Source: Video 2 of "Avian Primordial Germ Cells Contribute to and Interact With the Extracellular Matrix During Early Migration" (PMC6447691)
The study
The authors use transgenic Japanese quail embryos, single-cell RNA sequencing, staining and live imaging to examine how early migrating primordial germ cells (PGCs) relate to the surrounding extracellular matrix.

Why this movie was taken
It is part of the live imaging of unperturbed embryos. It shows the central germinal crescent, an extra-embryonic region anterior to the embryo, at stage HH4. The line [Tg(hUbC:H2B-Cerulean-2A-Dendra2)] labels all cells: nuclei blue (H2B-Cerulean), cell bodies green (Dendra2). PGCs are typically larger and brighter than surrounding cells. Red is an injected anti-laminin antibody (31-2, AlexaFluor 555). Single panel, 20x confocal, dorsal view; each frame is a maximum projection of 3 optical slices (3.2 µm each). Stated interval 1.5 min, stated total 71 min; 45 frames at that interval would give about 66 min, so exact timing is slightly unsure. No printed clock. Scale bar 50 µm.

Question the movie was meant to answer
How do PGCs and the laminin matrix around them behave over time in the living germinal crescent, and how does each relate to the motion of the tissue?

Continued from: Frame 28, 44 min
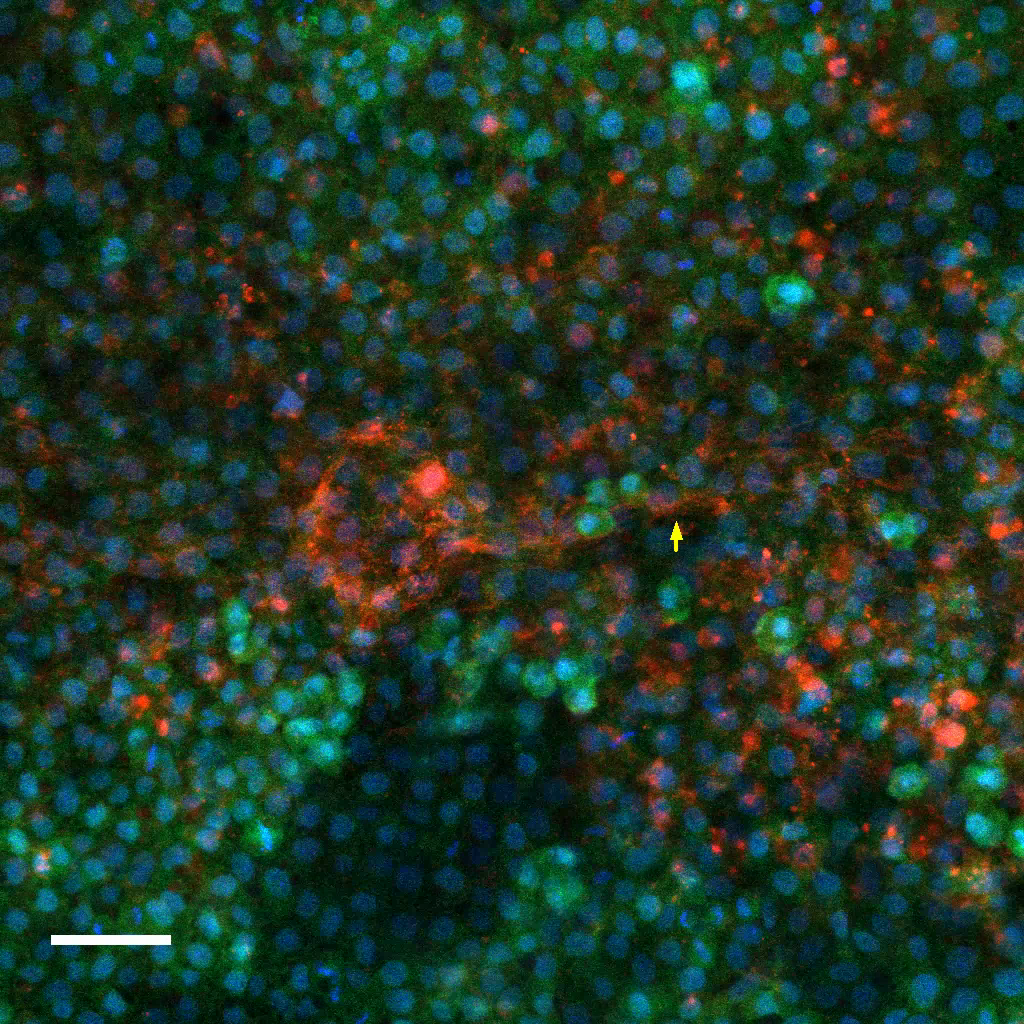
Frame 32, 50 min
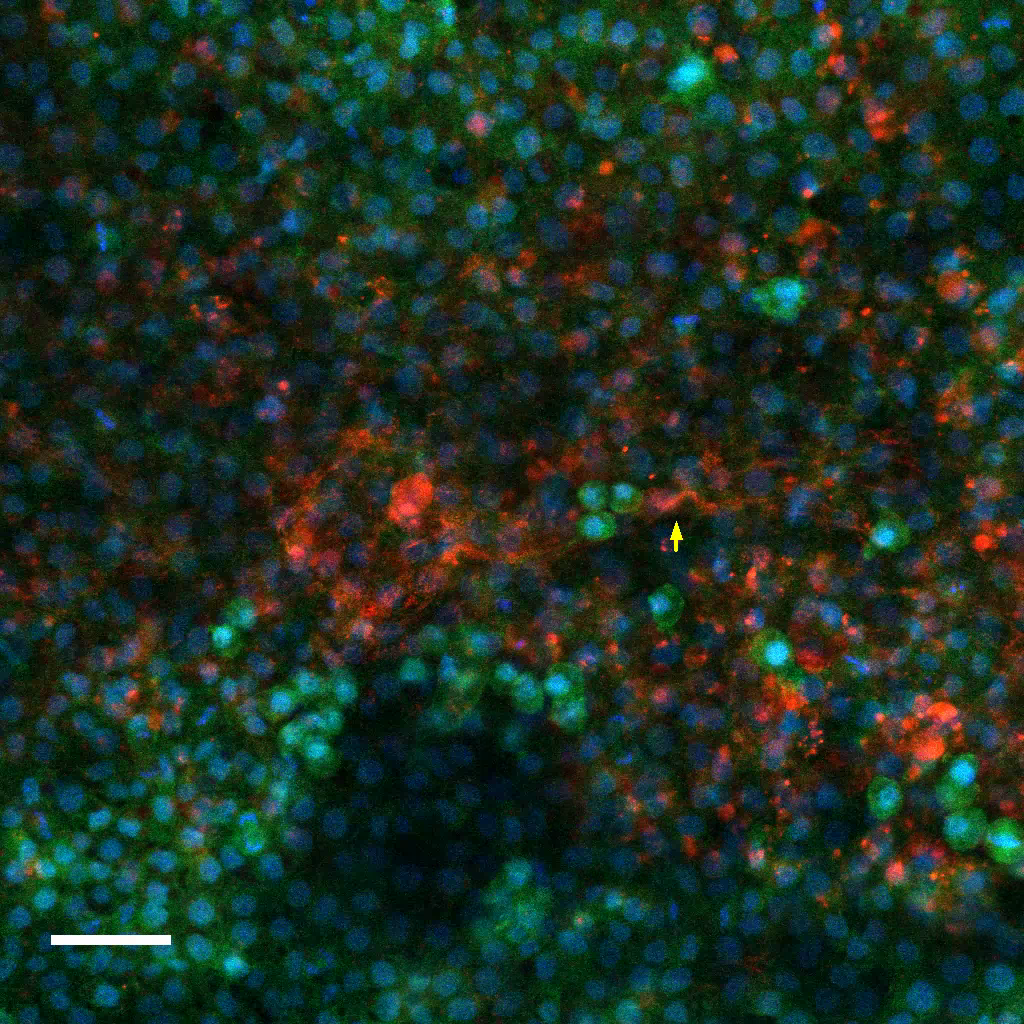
The two sides of the parting keep moving at different speeds, and the matrix between them seems to stretch. The three probable PGCs on the arch shift only about 2–6 µm, while the bright laminin-antibody body in the patch moves about 11 µm away from them, and the laminin strand between patch and arch thins. The strand at the arrow becomes kinked and brighter but stays nearly in place, perhaps because its tension has changed. Aggregates on the faster side move about 10–12 µm, and the probable PGCs beside them about 9–11 µm, which still favours carriage. The single cell below the arch moves only about 5 µm, so the gap widens less there.

PGC shape remains active. The large PGC among the aggregates elongates by 47 min, then rounds up with its nucleus off-centre. The cell near the arch's far end and the single cell below the arch each extend a small process by 50 min. All this fits protrusive activity, yet none of these cells clearly outruns its surroundings. The patch's ring blurs, through deformation or focal change.

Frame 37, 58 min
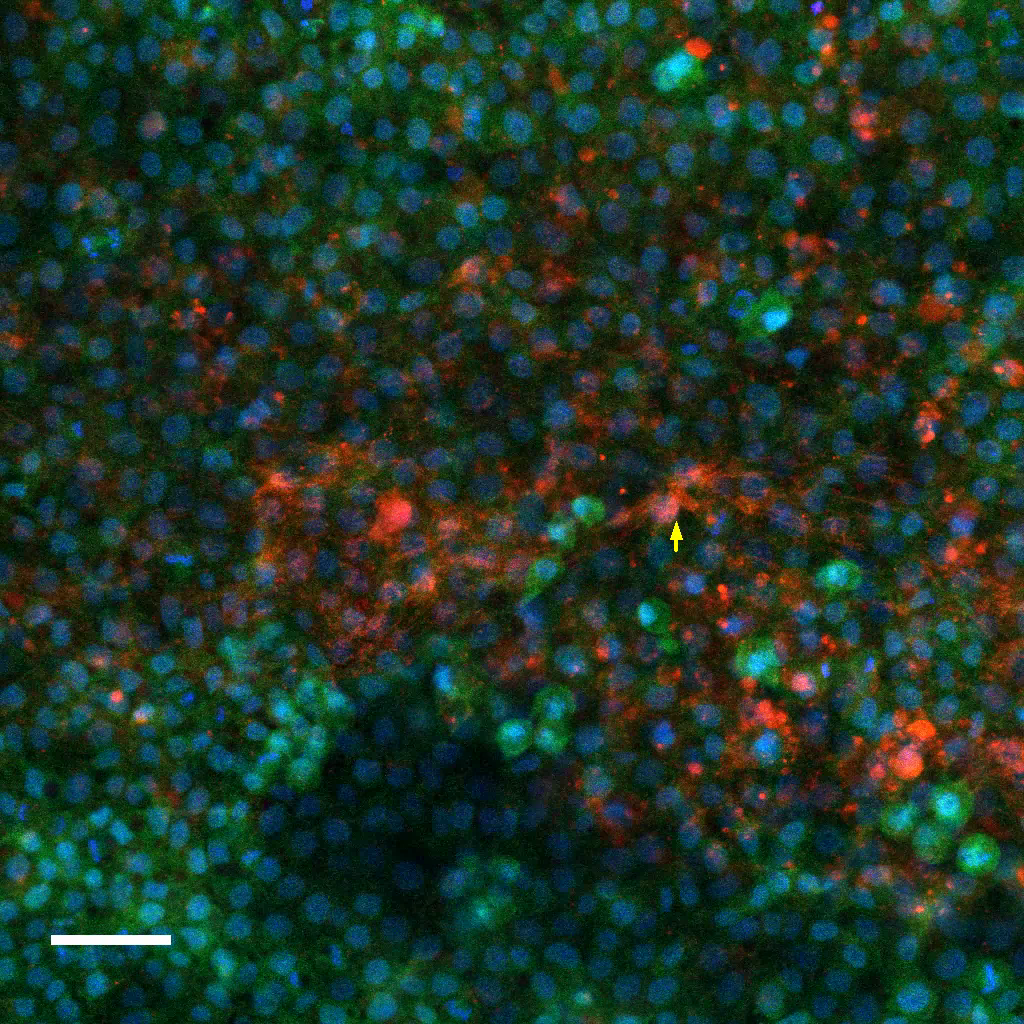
At least two probable PGCs now outrun the laminin around them, the strongest sign yet that these cells add their own crawling to the drift of their layer. The cell near the arch's far end travels about 26 µm, nearly half of it in the last 1.5 min, against about 10–11 µm for nearby aggregates. It moves toward the side where its process appeared at 50 min, as expected if that process led migration.

The three cells on the arch string out into a line. The upper two move about 19–20 µm, and the lowest elongates and moves about 28 µm, about half of it after 55 min, whereas patch laminin moves about 9–17 µm and the strand at the arrow stays put. My earlier reading that these cells stay with the slower laminin therefore no longer holds, although layer sliding could contribute.

The single cell below the arch moves only about 7 µm but extends its process into a swollen-tipped arm reaching about 18 µm from its nucleus. The arm lies off the cell's path, so it may be exploratory or a stretched attachment.

Other PGCs still look carried: the group beyond the aggregates moves about 11–15 µm while drawing closer together. One member keeps a metaphase-like plate throughout, so it can be displaced while in mitosis. Near the aggregates, a smaller cell's plate splits into two chromatin sets by 53 min, which confirms that division is being completed.

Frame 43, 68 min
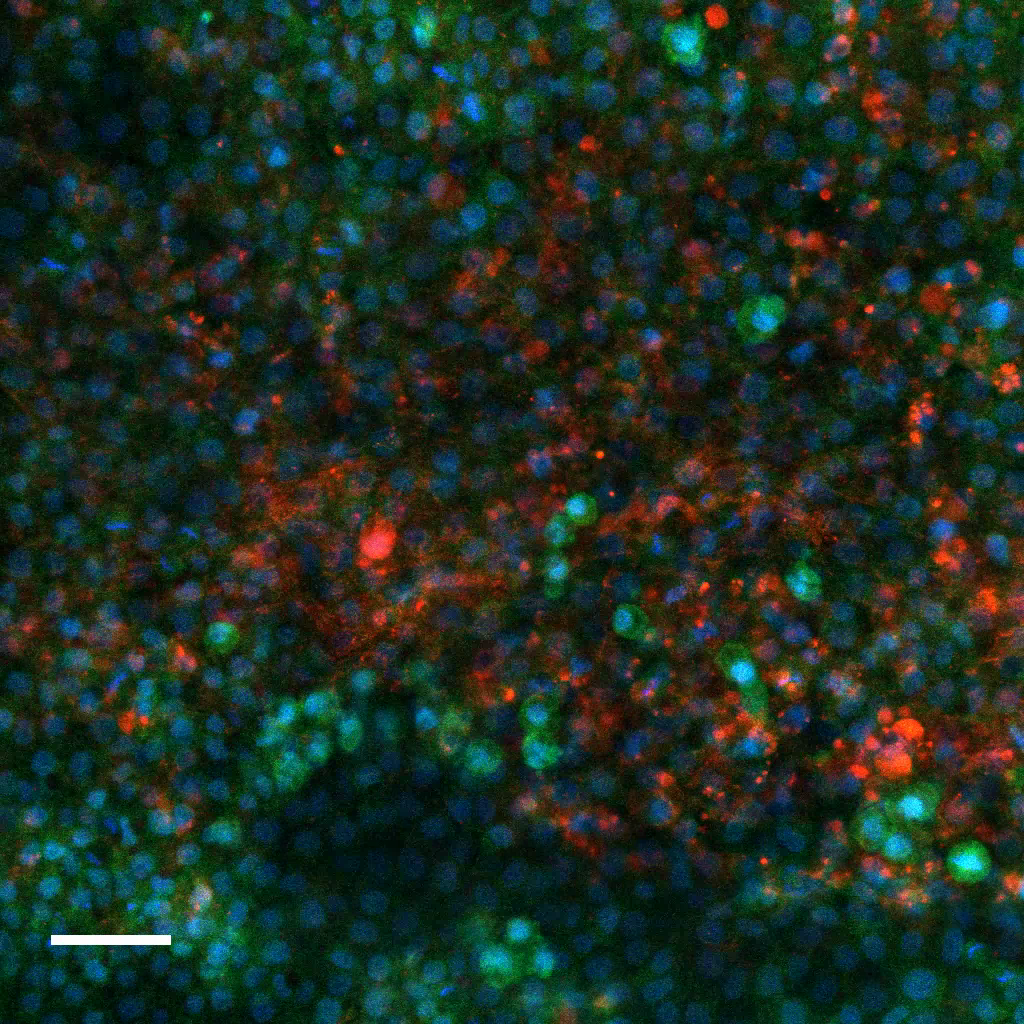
The probable PGCs now reshape and move individually as parts of the crescent diverge. The large one among the laminin aggregates extends a narrow process from about 61 min; by 68 min the whole cell is some 35 µm long, and the tip, about 26 µm from the nucleus, overlaps an aggregate in projection. Its nucleus moves only about 7 µm, close to the local drift, so this could be a protrusion or a stretched, adherent tail. The single cell below the arch instead shortens its arm.

The cell near the arch's far end advances steadily by about 15 µm, against 4–9 µm for nearby aggregates, which again favours crawling. The lowest arch cell rounds up and moves back about 5 µm, while its two partners shift only 1–3 µm, so their earlier run was brief. The patch's bright laminin body still travels about 13 µm away from them, so shared carriage has weakened here.

A bright cell near the tissue edge above the arch and its aggregate move about 10–15 µm the opposite way, as do nuclei of the sheet there, showing divergence; the isolated cell followed from the start moves only about 4 µm, in its earlier direction. The strand at the arrow stays put but blurs. A rounded bright cell appears beside the patch by 60 min, too abruptly to separate emergence from a focal change.

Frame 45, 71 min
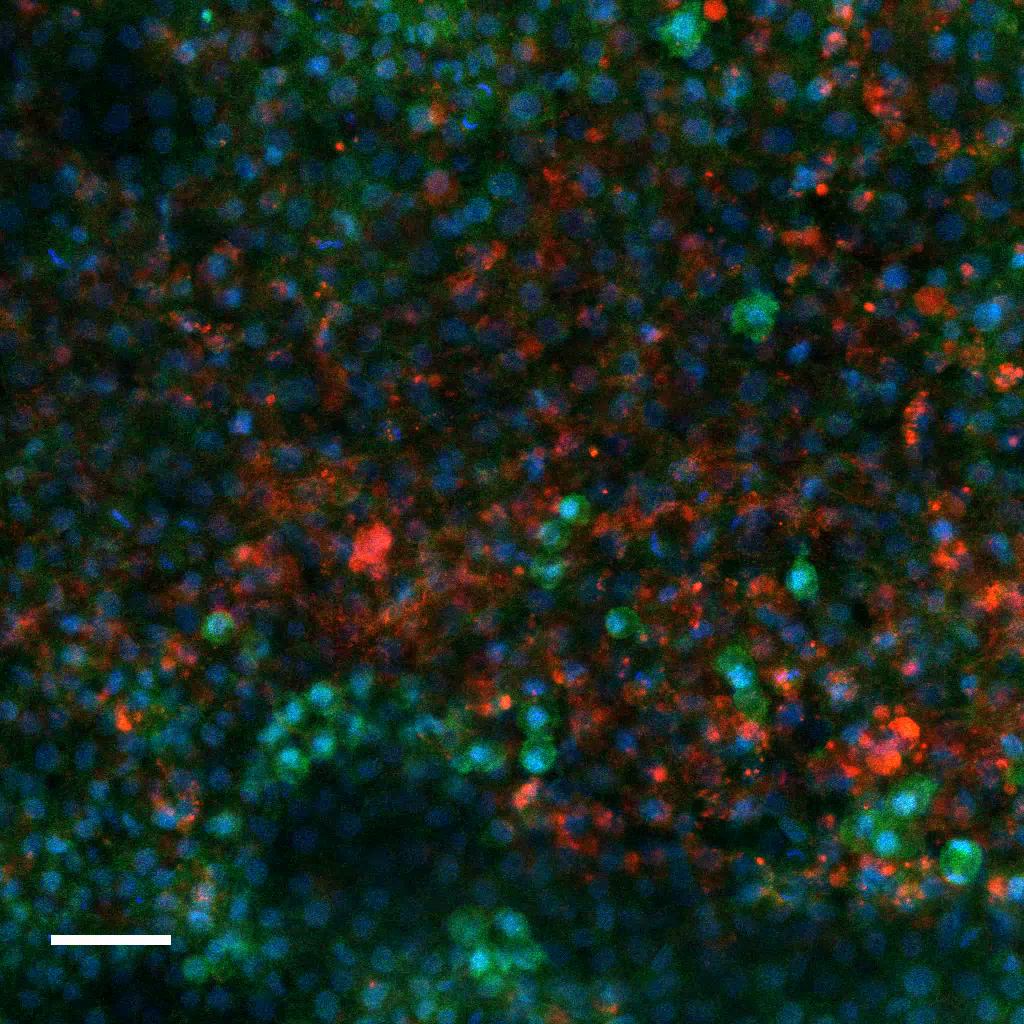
In the last 3 min a probable PGC begins to divide its chromosomes while its neighbours mostly reshape rather than advance. The rounded cell beyond the aggregates, which has held a metaphase-like plate since about 47–50 min, separates its chromatin into two sets about 14 µm apart by 71 min. This is anaphase, so a cell of this population can be carried with the laminin throughout metaphase and then divide in the crescent.

The three arch cells and the laminin patch's bright body shift about 2–5 µm in broadly the same direction, as do the PGC group beyond the aggregates and its neighbouring laminin. The cell near the arch's far end nearly stops (about 1–3 µm) but becomes spindle-shaped with a pointed process, so its crawling is probably intermittent. The large PGC's extension now looks broader and blunter while its nucleus moves little, as if thickening or retracting. Blurred patch fibres probably reflect focus. One metaphase-like plate in the sheet tilts, perhaps by spindle rotation.

Overall, this movie supports a laminin matrix that moves and deforms as a layer, sliding over a much slower nuclear sheet and carrying most PGCs, with brief individual excursions added. Without protrusion markers or depth tracking, it cannot fully separate crawling from layers sliding.

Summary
The germinal crescent behaves as layers that slide past each other, and its laminin matrix travels with most probable PGCs rather than with the sheet of nuclei. Across the movie, tracked probable PGCs moved roughly 65–110 µm and the patch's bright laminin-antibody body about 95 µm, in broadly the same direction. Laminin aggregates below the arch moved about 105 µm, while the nuclei around them shifted only about 25–30 µm, and those of the laminin-poor zone about 10 µm. From 5 to 27 min, PGCs, aggregates and fibres shifted together, converging on the laminin patch while the arch bent. From about 27 min a laminin-poor gap opened below the arch, reaching nearly 40 µm by 44 min and almost 50 µm by 50 min, as the two sides moved at different speeds; nuclei stayed visible across it. From 50 min the PGCs behaved more individually: the cell near the arch's far end ran ahead of its aggregates, and two others grew processes reaching about 18 and 26 µm from their nuclei. The bright cluster loosened, and divisions were completed: a smaller cell entered anaphase at 53 min and a probable PGC at 71 min.

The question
The movie answers this partly. It shows well that laminin is not a fixed track: in the 0, 18 and 34 min frames, fibres, aggregates and neighbouring PGCs shift together, so most PGC displacement is consistent with carriage. The carrier is not the whole tissue, because most nuclei lag well behind; it is probably a layer beside the epiblast. Active crawling is less certain. The cell near the arch's far end moved about 40 µm between 50 and 71 min, against about 16–23 µm for nearby aggregates. The three arch cells, however, moved only about 24–26 µm then, no farther than the patch's laminin body (28 µm), so their earlier run gained nothing over it. The projection cannot assign each cell to a layer, and PGC identity rests on size and brightness.

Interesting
The laminin and PGCs slide over nuclei that barely move, most clearly between 5 and 13 min. I am confident of the slip, but less sure which layer is which, or whether PGCs are carried by the matrix or help to drag it. Full-depth stacks with layer-specific labels would settle the first, and removing PGCs locally would test the second.

The laminin-poor gap below the arch could mark matrix tearing or shear between layers. I am confident it widens, but unsure why. Since nuclei still fill it, tearing of the whole tissue is unlikely. Cutting the strand with a laser would test for tension.

The far-end cell extended a process at 50 min and then ran, mostly along the drift, before nearly stopping by 71 min. This could be intermittent crawling. I am moderately confident, from one cell. A PGC-specific actin reporter, with myosin or Arp2/3 inhibition, would test it.

Some laminin-antibody bodies, including the patch's, stay compact while nearby fibres change. They could be cells that internalised antibody, but no single nucleus visibly travels with the two bodies followed; nuclei come and go beneath them. Trapped aggregates or cell fragments therefore seem at least as likely, though a nucleus outside the imaged depth would be missed. A membrane marker with acid-sensitive antibody dye, or a tagged laminin, would distinguish these. The moving fibres support matrix displacement independently.

